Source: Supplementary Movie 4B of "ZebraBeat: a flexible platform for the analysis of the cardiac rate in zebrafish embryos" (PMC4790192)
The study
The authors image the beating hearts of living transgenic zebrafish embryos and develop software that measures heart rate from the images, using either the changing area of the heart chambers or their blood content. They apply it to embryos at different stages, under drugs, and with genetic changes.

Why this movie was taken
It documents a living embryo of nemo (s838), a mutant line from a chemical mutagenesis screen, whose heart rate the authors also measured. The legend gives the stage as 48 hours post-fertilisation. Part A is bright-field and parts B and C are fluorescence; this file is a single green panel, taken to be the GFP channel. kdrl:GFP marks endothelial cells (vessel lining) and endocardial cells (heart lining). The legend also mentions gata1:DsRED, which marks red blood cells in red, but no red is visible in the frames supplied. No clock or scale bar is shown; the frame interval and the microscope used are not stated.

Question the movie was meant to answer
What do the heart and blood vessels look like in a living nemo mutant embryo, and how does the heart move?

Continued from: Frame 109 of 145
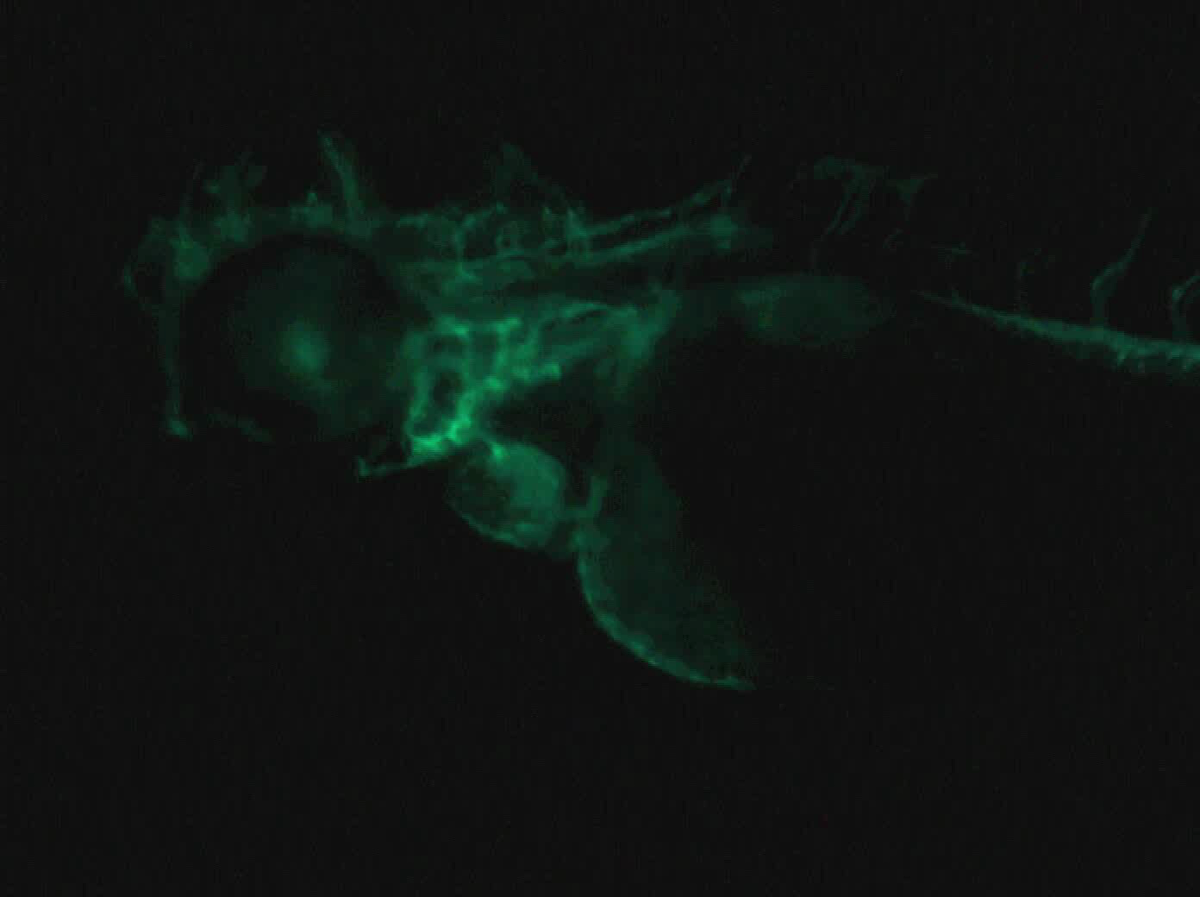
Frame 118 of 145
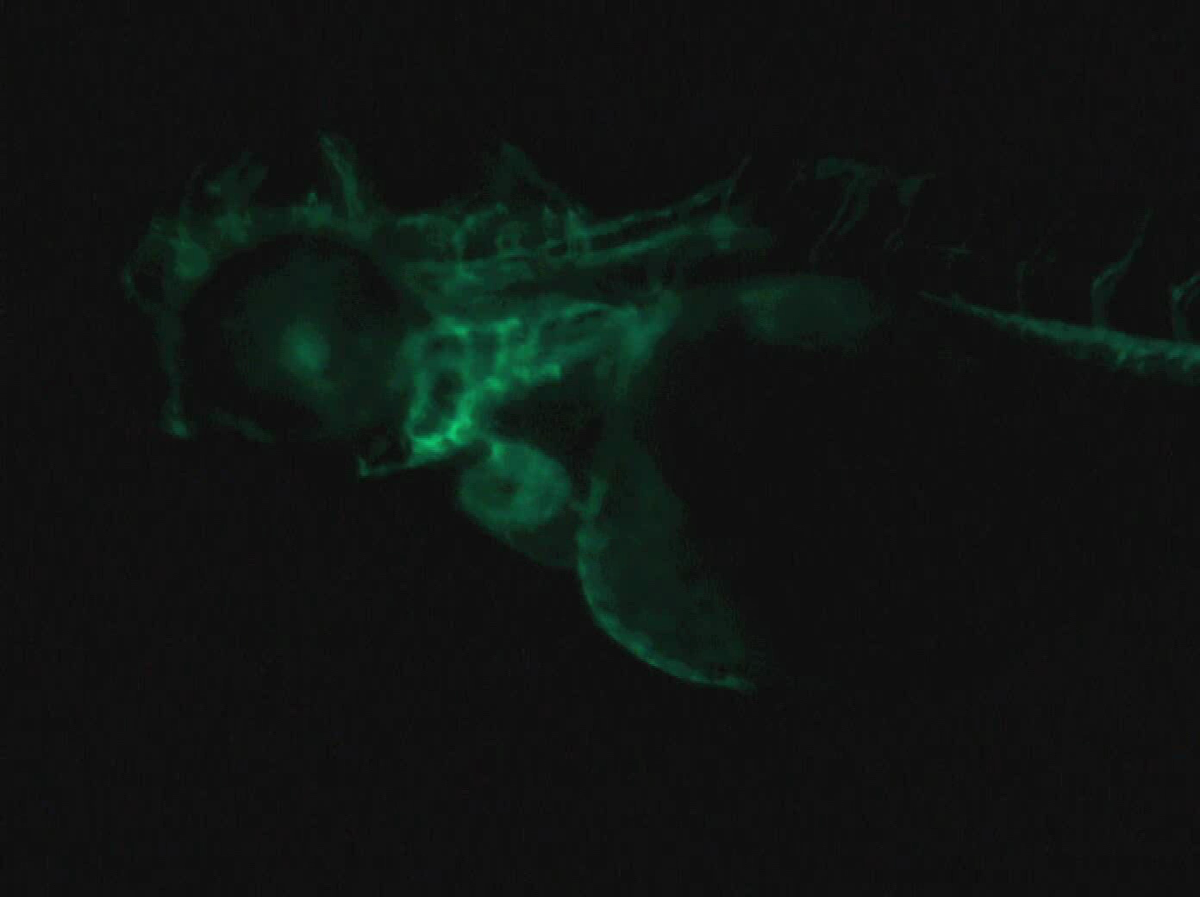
The heart's front chamber has probably contracted again, after one view in which it was fully expanded. First the notch beside the yolk filled with haze behind a thin, straight rim and the front reached its outer limit, much as at frame 105. Now the mottled front has become a thick, smooth ring around a small dim pocket, and the link to the probable venous inflow is only a thin bridge.

The pocket is probably lumen. The ring is compact, dense and set back from the earlier low front edge, so it is probably ventricular lining squeezed around a shrinking lumen, although rotation remains possible. Its shape is almost identical to frame 95, five images earlier, as a regular beat sampled at a fixed interval would give; the spacing need not be a single beat. The faint lower edge persists after the lining lifts, again favouring pericardial wall.

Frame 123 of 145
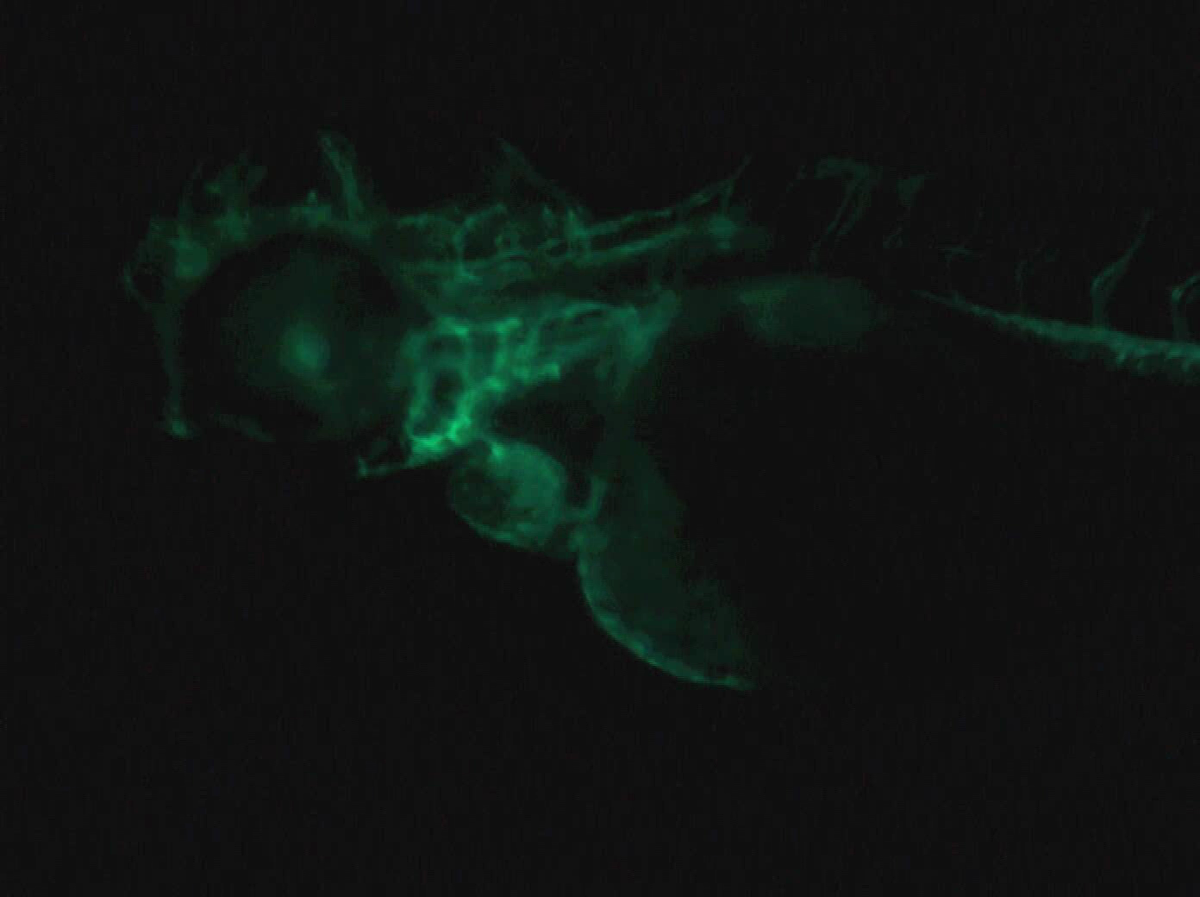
The heart has probably relaxed its front chamber after the contraction seen at frame 118. The small dim pocket of the ring is now a broad, mottled front space, with dense lining gathered behind it below the outflow link, as in early refilling of a ventricle. The ring at frame 95 was also followed directly by this shape, at frame 100, so the same order has now appeared twice. Rotation or a swinging atrium could still reshape the overlap.

Patchy kdrl:GFP signal now runs along the lower edge, where only haze lay below the ring. That fits endocardium pressing outward toward a pericardial wall that stayed in place. The notch beside the yolk persists, and the bridge to the probable venous inflow hangs lower, so the heart still tugs on this attachment. Blood entry remains inferred.

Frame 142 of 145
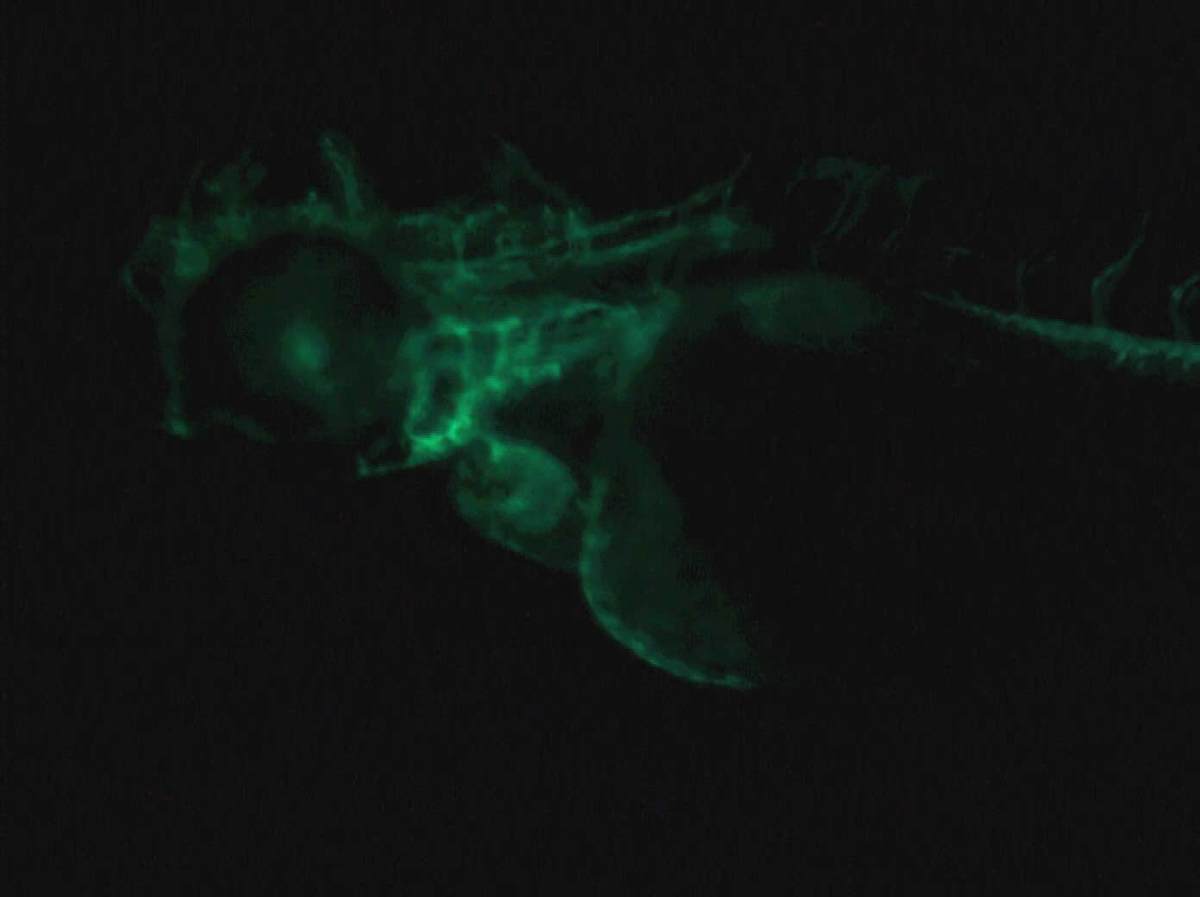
The heart keeps beating near the end of the clip, and its front chamber has probably begun to shorten while the rear one is full. Four successive views show the endocardium as a smooth oval close to the yolk margin, then drawn off the yolk with an open notch and inflow bridge, then gathered behind a wide front, and now as a similar oval again. These reversals fit an atrium that repeatedly fills and shortens, although images this far apart could hide extra beats. The front is smaller and denser than in the earlier oval, but less so than in the rings, as expected early or late in ventricular contraction.

A denser patch lies within the oval beside the dim front space, probably where the two chambers' linings overlap, perhaps near the atrioventricular canal. Below, the lining has lifted away, leaving haze above a thin rim that still runs to the yolk, so that rim is probably pericardial wall and the haze pericardial cavity.

The arch and trunk vessels stay in place throughout, so this mutant has a patterned vasculature and a repeatedly moving heart, but its rate and blood flow remain unproven here.

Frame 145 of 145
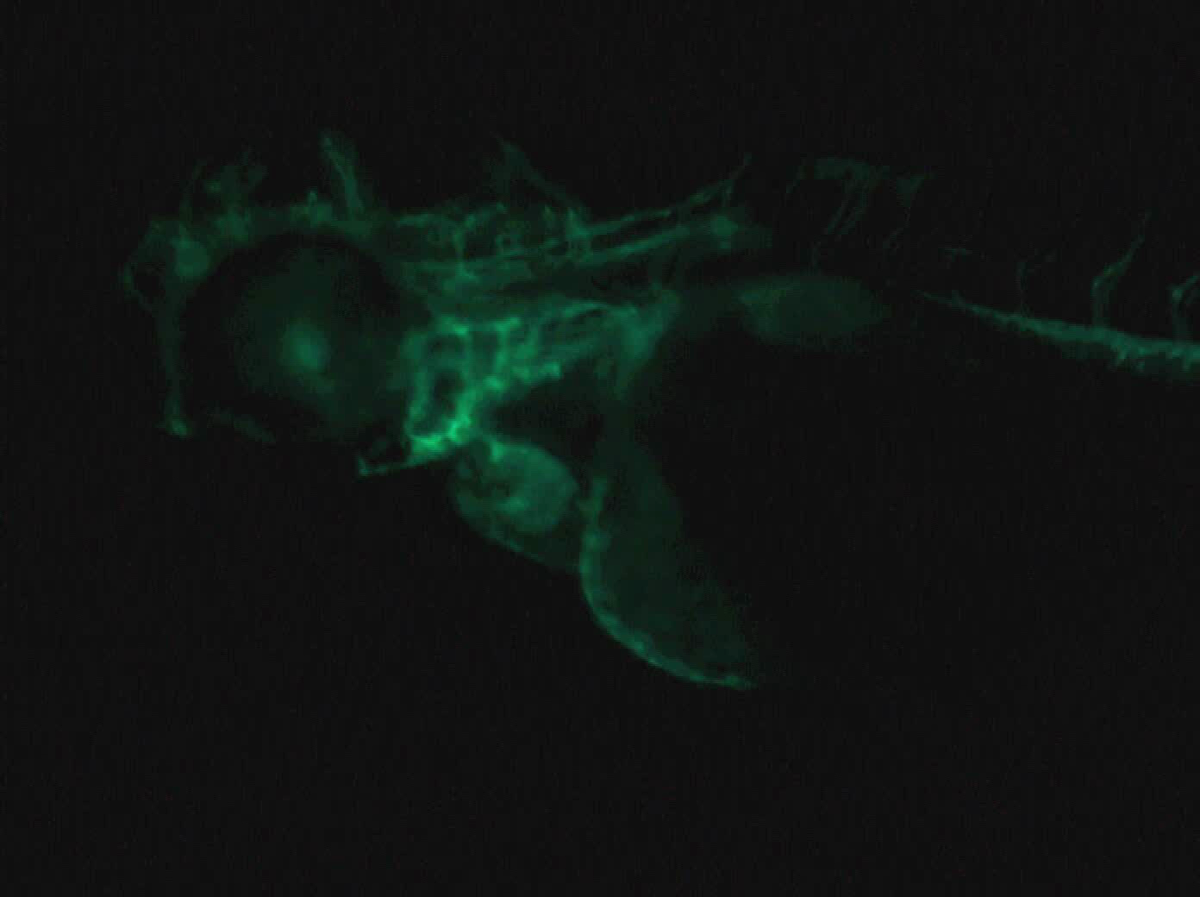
The heart did not visibly change over these last three frames. They repeat the image first shown at frame 142, with the same oval lining, denser patch and narrow gap at the yolk margin, so the stillness does not show that the heart has paused. The probable atrium therefore still looks filled only because no newer view of it is given.

The whole clip holds each view of the heart in this way, which means that still periods cannot serve as evidence of slow filling or of a delay between the chambers, and sudden changes cannot serve as evidence of fast muscle. The repeated, reversible shape changes remain good evidence of a beating heart within a patterned vasculature. Chamber order, rate and ejection are still unproven.

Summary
The heart of this nemo embryo beats repeatedly beneath a patterned vascular tree. The contractile muscle is unlabelled, so kdrl:GFP shows its work through the endocardium it deforms. In zebrafish generally, pacemaker cells at the venous pole trigger the atrium, then the ventricle (PMC7914448), which ejects through the outflow tract to the arches.

The front chamber, probably ventricle, alternates between small and dense (frames 1, 34, 49, 95, 118) and large and dim, edged by a thin rim (2, 20, 44, 53, 76, 92, 105). Its size and signal change in opposite directions, as expected if one thin lining is gathered and then stretched. The rear chamber, probably atrium, rounds against the yolk (20, 61, 142) and draws away, leaving a V or bridge to the probable inflow (86, 100, 109, 123). The file contains only 32 different images, each usually held for four or five frames, so pauses and sudden switches are not biological. In the second half, similar shapes return every five images (95 and 118; 100 and 123), which fits a regular beat sampled sparsely.

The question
The movie answers this partly. It clearly shows that the heart moves: the endocardium differs among frames 1, 49, 86, 109 and 142, while arch, eye and trunk vessels stay in place. It also shows labelled head vessels, an arch network, an axial trunk vessel with intersegmental sprouts, and yolk-margin endothelium. Frames 44 and 49, or 118 and 123, best show the front chamber expanded and contracted.

Red cells are not visible in this panel. The companion red panel shows a dense, unchanging pool over the front of the yolk, where this panel shows the probable inflow vein, and fainter red cells that shift within the heart. The legend states that circulating blood cells are absent and accumulate at the inflow. The beating seen here is therefore not evidence of effective circulation, and "filling" above means chamber shape. Chamber identity and contraction order remain probable only. The images recur about every two and a half images or at an alias of this, so neither a rate nor the direction of the cycle is fixed without the frame interval. No matched wild-type sibling is shown, so no shape can be called a nemo defect.

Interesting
A heart that changes shape yet leaves blood pooled at its entrance is the most striking point. Weak contraction, back-flow between chambers, or a blocked inflow or outflow could each explain it. In another zebrafish mutant with poor myocardial function and no endocardial cushions, blood toggles between atrium and ventricle and no circulation forms (PMC406391). I cannot choose among these here. Tracking red cells and lining together at high speed, in mutants and siblings, would decide.

The probable inflow is repeatedly pulled by the heart, as the V at frame 49 and bridge at frame 109 show. Contraction may strain inflow endothelium and perhaps help shape it. I am confident of the movement, unsure of any function. Stopping the beat reversibly and following inflow shape would test this.

A faint edge below the heart stays when the lining lifts (118, 142), while a sharper rim appears only when the front chamber expands. The faint edge is probably pericardial wall and the sharp rim stretched endocardium pressed toward it; I hold this moderately. Light-sheet imaging with separate pericardial and myocardial markers would decide.

